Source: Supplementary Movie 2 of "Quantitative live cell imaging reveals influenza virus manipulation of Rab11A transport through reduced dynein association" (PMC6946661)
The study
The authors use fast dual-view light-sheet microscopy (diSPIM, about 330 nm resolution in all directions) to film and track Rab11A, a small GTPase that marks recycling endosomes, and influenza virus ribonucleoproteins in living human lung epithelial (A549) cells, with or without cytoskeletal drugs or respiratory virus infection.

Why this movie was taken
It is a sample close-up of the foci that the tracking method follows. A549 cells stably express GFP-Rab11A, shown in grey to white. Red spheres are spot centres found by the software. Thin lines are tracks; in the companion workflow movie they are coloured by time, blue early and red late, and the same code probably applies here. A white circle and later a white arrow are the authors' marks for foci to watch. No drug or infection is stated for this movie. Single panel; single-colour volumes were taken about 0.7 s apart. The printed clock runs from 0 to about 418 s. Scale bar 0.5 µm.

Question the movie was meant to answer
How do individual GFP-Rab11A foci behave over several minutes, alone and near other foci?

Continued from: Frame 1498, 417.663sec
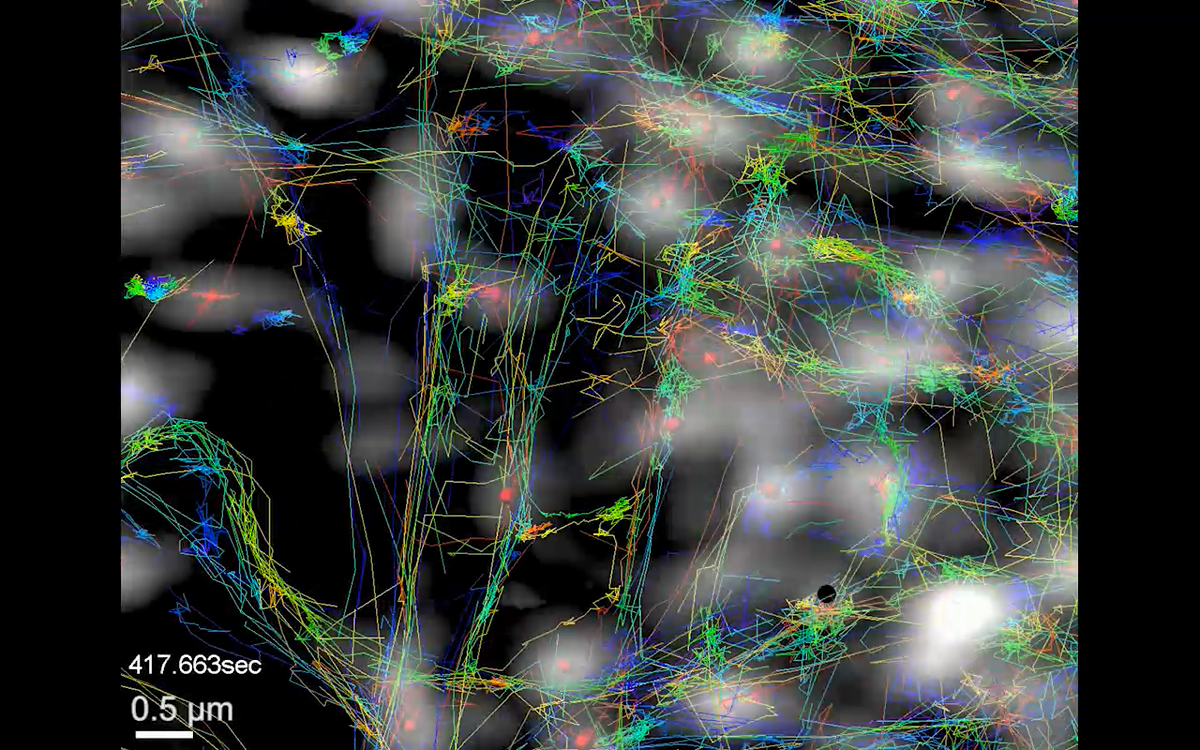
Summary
Rab11A marks recycling endosomes, which other work links to kinesin, dynein and myosin V (PMC5599730, PMC9845747). Here its membranes alternate between lingering and running, within micrometres of each other. Tracks accumulate in long bundles, probably shared microtubule routes, where carriers run in bursts of about 0.3–1 µm/s, occasionally near 1.7 µm/s, often stretched, in both directions, and sometimes reverse (150–153 s).

The circled focus lingers early, grows a lobe that becomes a second focus at 42–44 s and leaves in a stop-and-go run, dims and recovers (97–131 s), then breaks up by 156 s as signal leaves along neighbouring bundles. One streak runs at about 0.6 µm/s, stalls beside a track tangle for roughly 18 s, then clears by 179 s.

The arrowed focus runs up its bundle at 0.5 µm/s (194–197 s), stops, creeps to the next bundle at about 0.03 µm/s (204–231 s), stays tethered, returns by 329 s, holds again, and leaves its site at 401–403 s, fate unknown. The cytoskeleton, motors and cargo are unlabelled, so mechanisms are inferred.

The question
Largely answered for motion. Individual GFP-Rab11A foci pause for seconds to minutes, run, stretch and reverse. The arrowed focus shows this best (197, 234, 329 and 365 s). By their captions, the study's companion movies show greatly reduced movement under nocodazole but robust movement under latrunculin A, which supports microtubules for the runs.

Near other foci, they touch, appear bridged, brighten or divide, then usually separate within seconds. Carriers meet or pass the arrowed focus at 262, 303–305, 319 and 354–361 s without dragging it along. The authors' caption reads such events as fusion and fission. Division-like events are clearer (42–47, 136–156, 405 and 416–417 s), though parting vesicles fit too. The best candidate for joining is at 306–307 s, when a link disappears as the arrowed focus brightens and stays brighter. Lasting fusion is still not proved, because one label, saturation, about 330 nm resolution and possible depth movement leave docking, fusion and overlap hard to separate.

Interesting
First, the arrowed focus crosses between bundles both ways more than tenfold slower than bundle runs. Another carrier sidesteps at the same place in about 2 s (303–305 s), so the gap itself is not a barrier. Myosin V on actin, or a drifting tether, could explain the slow crossing. I am confident of the slowness, not the cause. Test with actin and microtubule labels, and latrunculin, nocodazole or myosin Vb inhibition during such a crossing.

Second, some sites repeatedly fill and empty, such as the one upstream of the arrowed focus (224–249 s). They could be sorting hubs, actin traps or filament crossings. I am moderately sure that they recur, since depth movement could mimic it. Test with faster volumes, cytoskeletal labels and photoactivated Rab11A.

Third, rounded foci become bands 2–3 µm long and then compact again, suggesting tubulation and fission, convoys, or a tug-of-war; one stretched pause precedes a reversal at 150 s, as seen with purified motors on vesicles (PMC10662051). I am confident of the shape changes, but not whether membrane is continuous. Test with super-resolution or correlative electron microscopy, and two-colour cargo to detect exchange.

